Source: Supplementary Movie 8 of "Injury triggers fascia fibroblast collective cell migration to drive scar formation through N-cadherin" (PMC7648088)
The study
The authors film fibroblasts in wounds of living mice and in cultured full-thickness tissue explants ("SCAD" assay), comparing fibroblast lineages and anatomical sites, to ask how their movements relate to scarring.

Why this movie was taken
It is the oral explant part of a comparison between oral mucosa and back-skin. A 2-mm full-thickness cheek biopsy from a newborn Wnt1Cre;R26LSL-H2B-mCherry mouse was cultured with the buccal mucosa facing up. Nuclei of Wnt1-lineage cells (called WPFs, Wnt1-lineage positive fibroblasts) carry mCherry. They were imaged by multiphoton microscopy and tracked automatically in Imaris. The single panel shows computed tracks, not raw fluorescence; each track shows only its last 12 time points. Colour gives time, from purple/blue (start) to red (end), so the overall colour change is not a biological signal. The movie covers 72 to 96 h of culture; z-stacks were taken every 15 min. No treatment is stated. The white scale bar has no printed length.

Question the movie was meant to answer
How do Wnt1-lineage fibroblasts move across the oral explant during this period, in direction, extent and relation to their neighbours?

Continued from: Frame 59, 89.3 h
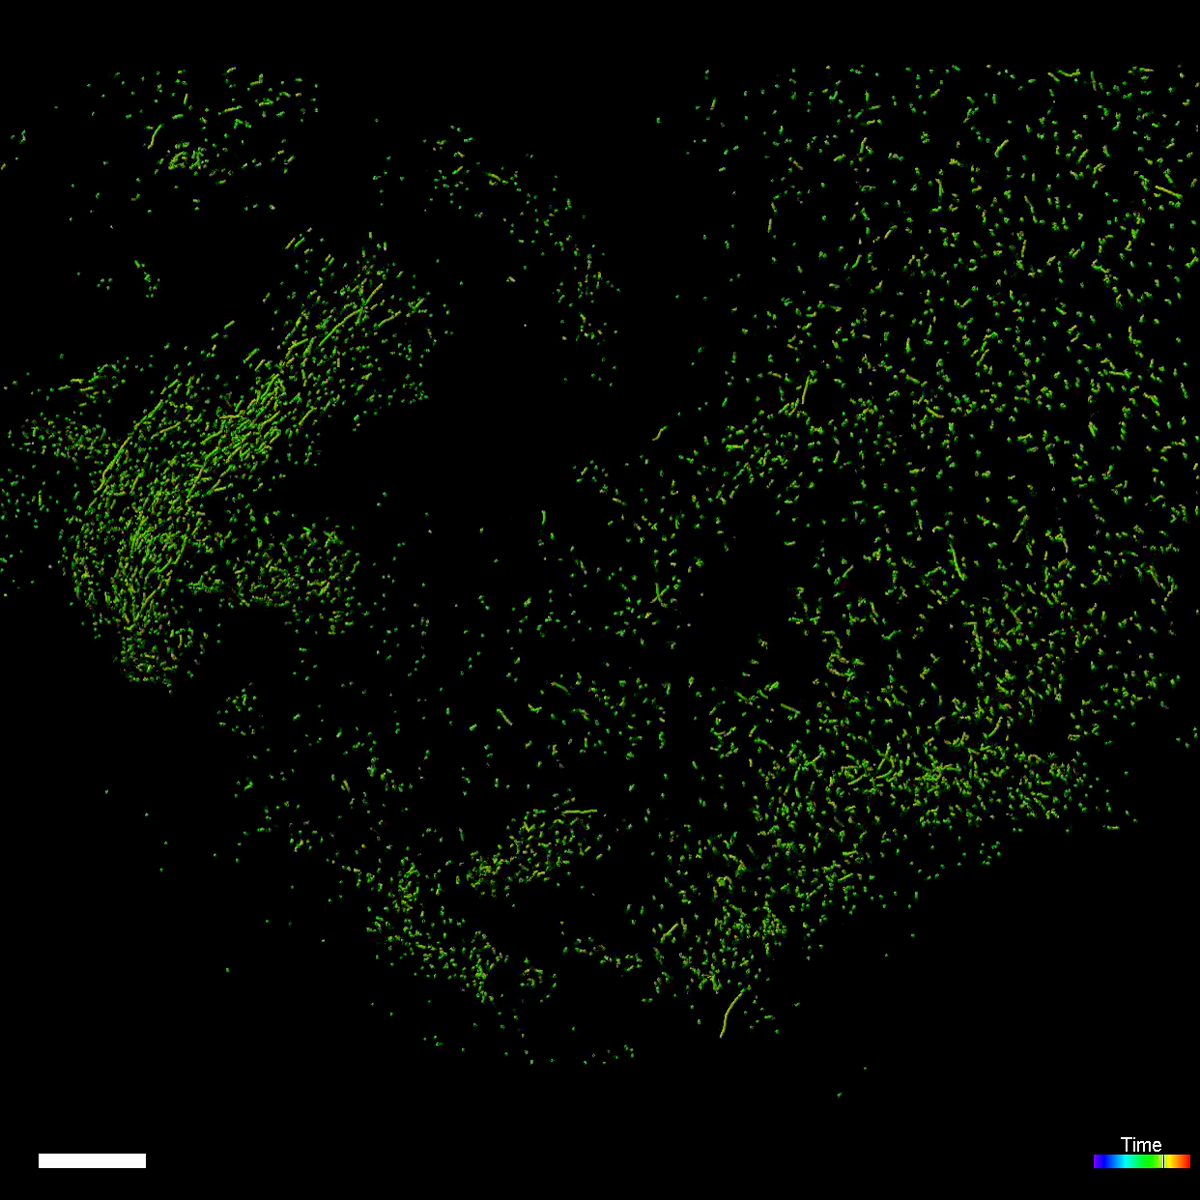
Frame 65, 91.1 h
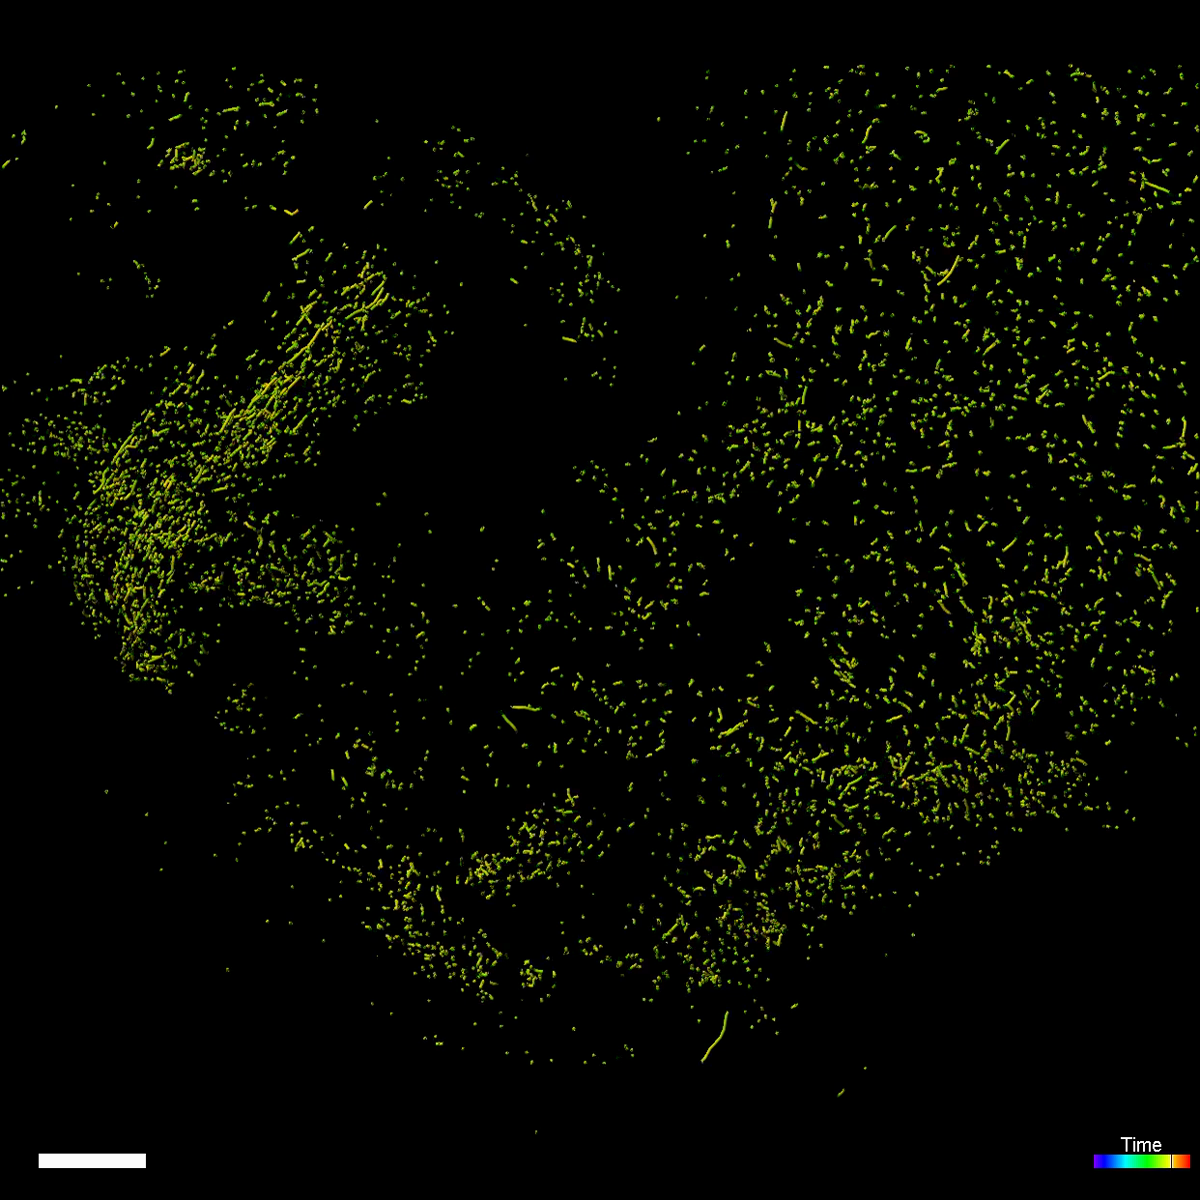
WPFs still move along the aggregate's long axis, with the clearest alignment in the arm. Long, parallel streaks persist there at 91.1 h, while many tracks in the core and its outer curve look shorter and more mixed. Much of that shortening comes with the display refresh at 89.9 h, and long tracks remain about as frequent in the core as in the arm, so the core has probably not slowed. The arm's alignment survives the refresh, supporting a lasting local guide, probably oriented collagen or matrix tension. Its outward bias has faded: growing tracks in the arm now extend both ways, as they do in the core.

The lone WPF at the lower edge kept moving outward for most of this interval. Both ends of its track advance toward the free margin, and its leading end gained about half a nuclear length per time point before stalling near 90.8 h, so this was sustained, directed crawling rather than a passing tug. No neighbour follows it. In the loose population, a few new long paths appear among cells that barely move relative to one another. Since 82.6 h the whole loose region has drifted a further half nuclear length or more away from the lower edge, yet the sparse centre stays unfilled.

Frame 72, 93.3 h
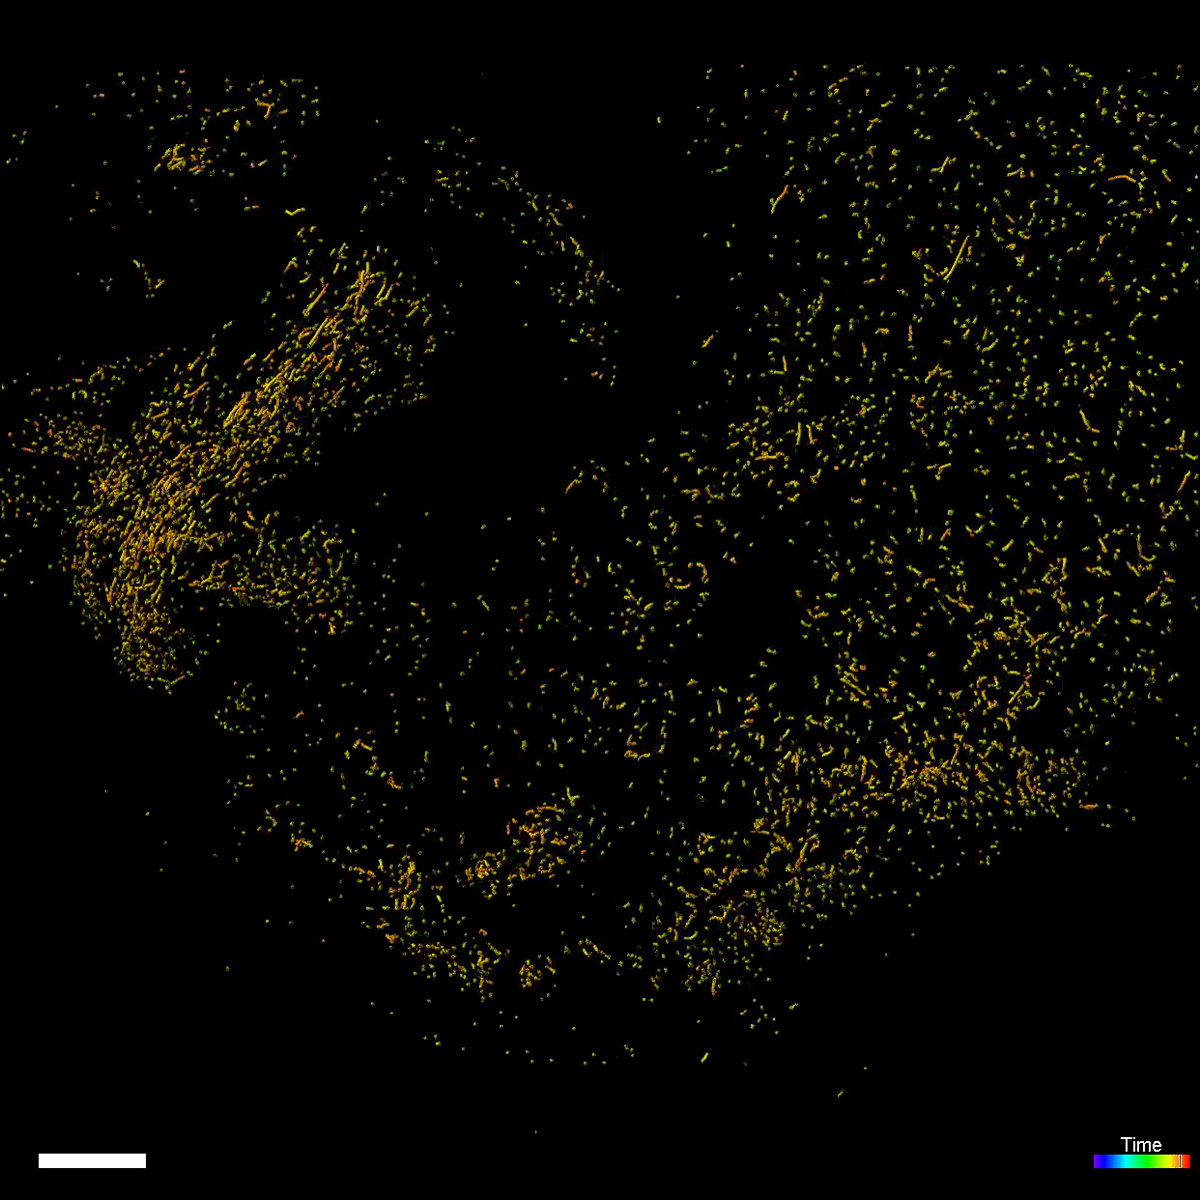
WPFs in the dense aggregate again draw a continuous band of parallel streaks: the core looks fuller while the arm keeps its alignment, although its longest paths have shortened. The core's streaks lengthen over about an hour and carry new time points, so the shorter, mixed tracks I described there at 91.1 h were brief or partly a display effect. Cells in the core continue to travel both ways along the axis. Repeated runs along one axis still favour a lasting guide, probably oriented collagen or matrix tension. Where the core meets the side arm, a few tracks run crosswise toward the side arm, so neighbours do not all share one axis. This fits branching fibre tracts better than uniform drift.

The lone WPF at the lower edge gains no more ground outward. Its track shrinks to a stub at an unmoving leading end, without newer time points, because tracking was lost rather than because the cell stopped: the raw nuclear recording of this explant shows what appears to be the same nucleus turning sharply and moving on beside the margin by about three nuclear lengths. In the loose population, scattered cells make new runs among neighbours that move little, and the aggregate still neither spreads nor gathers cells.

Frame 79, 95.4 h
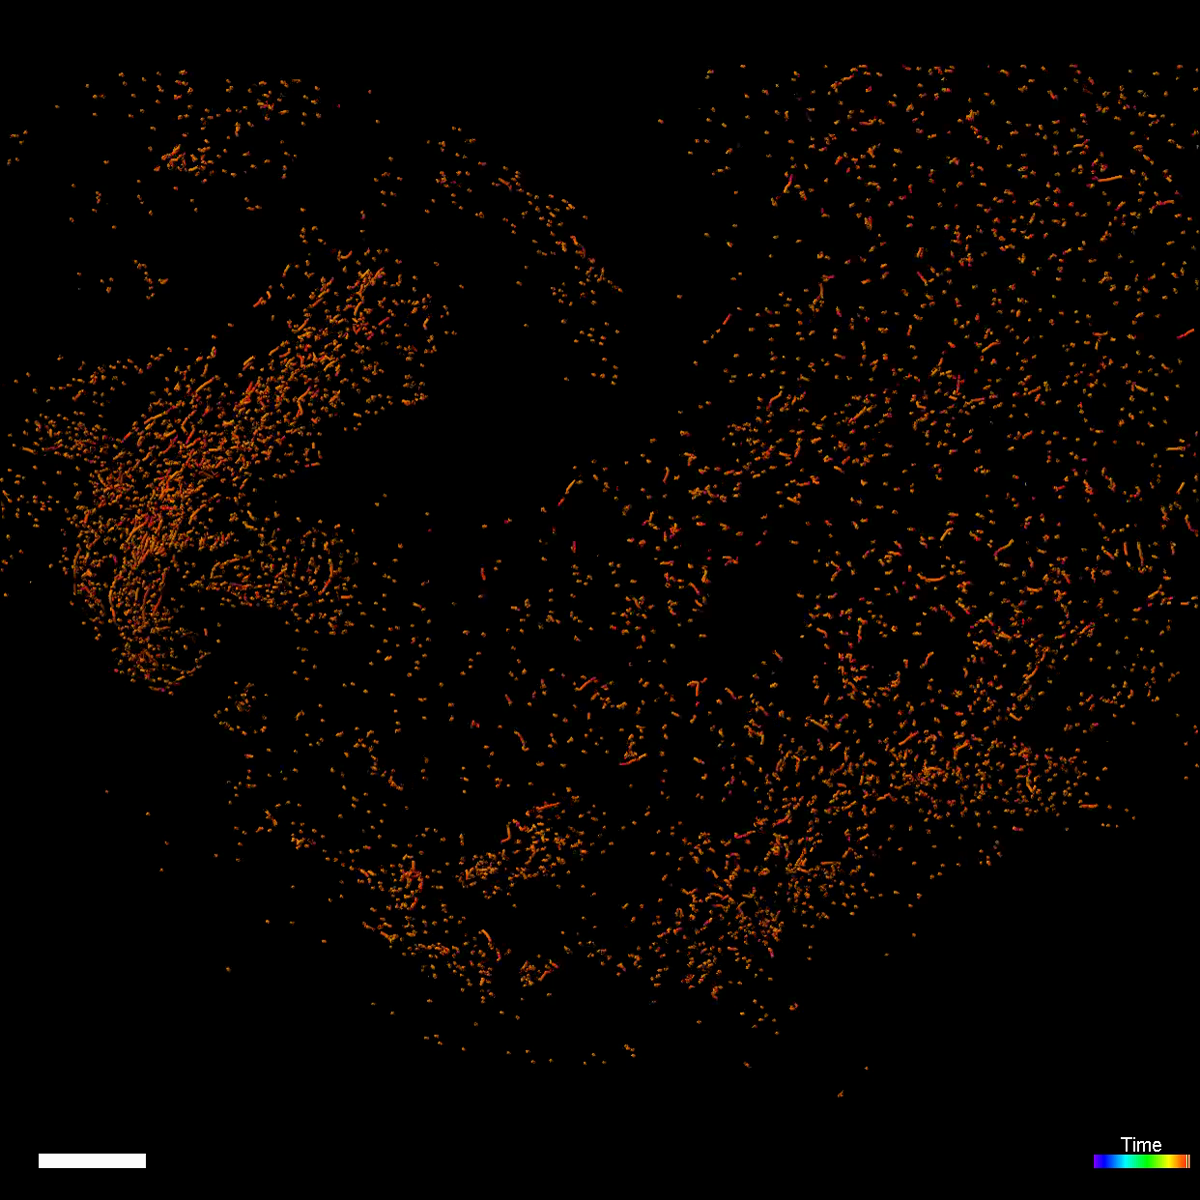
WPFs in the dense aggregate are still moving along their shared axis near the end of the recording, and long runs now reach from the arm through the core to the bend above the tip. The arm's longest streaks were made mostly of older time points and drop out between about 93.6 and 94.8 h, so those cells probably slowed or were lost to tracking; long tracks are now about equally common in arm and core. In both, growing tracks extend either way along the axis. Curved, parallel streaks now reach closer to the tip, and some tracks near the side arm's far end run across its length. This change of axis from place to place fits cells following curved or branching matrix better than uniform tissue drift.

In the loose population, new solo runs replace earlier ones while neighbours barely move, and the region's shared drift away from the lower edge has slowed. Over the full period, then, these oral WPFs show lasting local alignment, scattered individual crawling, and a slow displacement of the loose tissue by roughly one nuclear length, with no tissue-wide convergence on a point; the sparse centre stays unfilled. Two-way travel makes crawling along a guide more likely than bulk carriage in the aggregate, but tracks alone cannot exclude shearing matrix.

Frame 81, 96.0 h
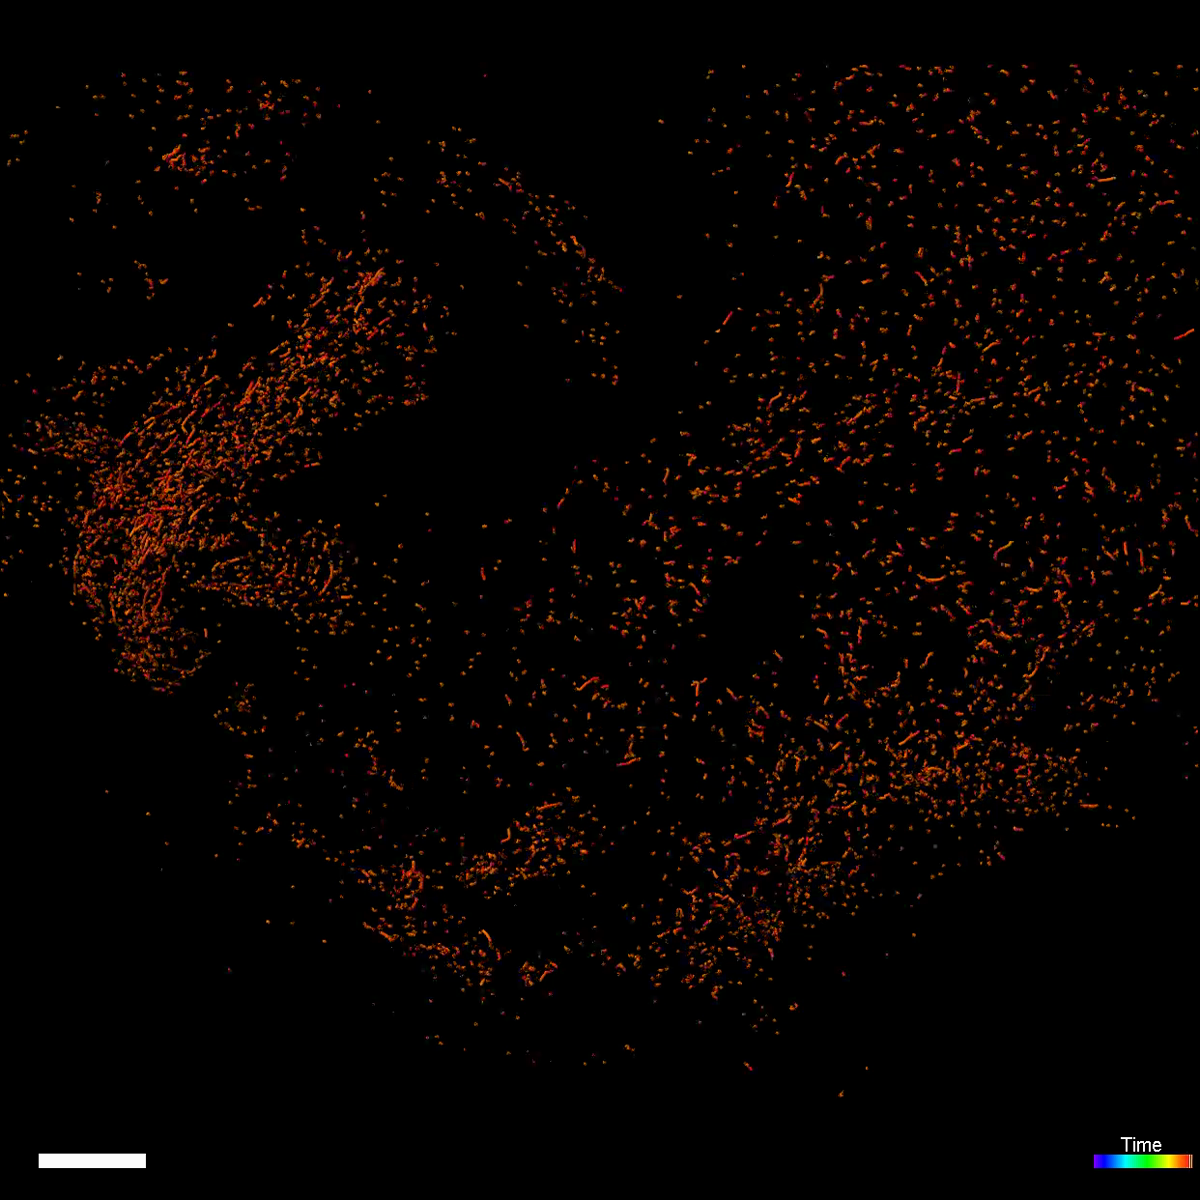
WPFs in the dense aggregate keep their local alignment through the last half hour, with no new change in behaviour. Parallel streaks still run through the arm and core and curve toward the tip, and a few crosswise tracks persist in the side arm. So short an interval renews only a fraction of each track window, and the final step adds almost no new path: the raw recording of this explant is blank at its last time point, so tracks can only expire there. This shows continuity rather than a fresh burst of movement or a sudden slowdown. The arm still holds several long streaks, though more remain in the core.

Beside the sparse centre, one WPF's track loses its older end while its newer end stays put, consistent with a solo run ending in a pause, unless tracking was lost. Its neighbours barely move. The fainter, thinner tracks around the tip and in the sparse tissue below it are best read as expiring trails rather than cells leaving. The aggregate ends the recording without visible spreading or gathering.

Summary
Wnt1-lineage fibroblasts (WPFs) in this cheek explant move mainly within the regions they already occupy. Known work shows that such cells can crawl along collagen or pull on it, and pulling can carry neighbours too. The rise in tracked cells from 72.0 to 75.3 h is mostly tracking start-up, not growth. By 73.2 to 75.3 h, WPFs in the dense aggregate align along its upper arm, then its core, and this curved axis lasts to 96.0 h. Until about 89 h most growing arm tracks extend toward the arm's upper end; later they go both ways, as core tracks do for most of the movie. A lasting axis used in both directions by changing cells suggests a structural guide, probably oriented collagen or matrix tension. In the loose population, most WPFs make short movements and scattered cells make longer solo runs, but the whole region also drifts slowly away from the lower free edge, by about one nuclear length from 75.3 to 96.0 h, while the aggregate stays put. One lower-edge WPF travels outward alone from about 88 to 91 h; its track is then lost, although the raw recording shows a nucleus, apparently the same one, turning and moving on. The aggregate's outline and the sparse centre persist. Display refreshes every twelve frames, as at 82.6 and 89.9 h, make apparent speed changes unreliable. The raw recording's clock advances 15 min per frame, 20 h in all, so the hours given here may run up to four hours late by the end.

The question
The movie answers in large part. Most WPFs stay local, and three kinds of movement coexist. In the aggregate, neighbours share an axis from 75.3 h onward but not a direction, without visible spreading or gathering. In the loose population, individual runs are independent of neighbours (78.4, 85.1, 91.1 h), and the lower-edge cell shows that a WPF can travel alone. Beneath those runs, the loose tissue shifts coherently and slowly, so its cells are not wholly independent. Nothing converges on one point. Two-way travel favours crawling in the aggregate, but tracks cannot exclude matrix shear. Distances in micrometres cannot be given because the scale bar has no length. This movie alone cannot establish a difference from skin or a link to scarring.

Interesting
Aligned and disordered movement coexist in one explant. In the raw recording, aggregate nuclei are already elongated along the same axis at the start, more than elsewhere, so the alignment precedes the movie. Aligned cues orient carcinoma cell migration and lengthen straight runs (PMC5394287); oriented matrix could do the same here, but a nerve-like bundle of Wnt1-lineage Schwann cells is another possibility. I am confident of the contrast, not its cause. Second-harmonic collagen imaging with lineage markers, then collagenase or myosin inhibition, would test it.

The loose tissue's slow drift, seen in both tracks and raw nuclei, spares the aggregate, so it is not simply stage movement. It may be weak contraction or relaxation of the cut explant. I am confident it occurs, not why. Bead or collagen tracking with myosin inhibition would test this.

The gap inside the loose population moves two to three nuclear lengths away from the aggregate and toward the lower edge from 75.3 to 96.0 h, against that drift. Simple carriage by the drifting tissue is therefore unlikely; cells may crawl into its near side and clear its far side, or change depth. Confidence is moderate. Raw nuclei in three dimensions would distinguish these.

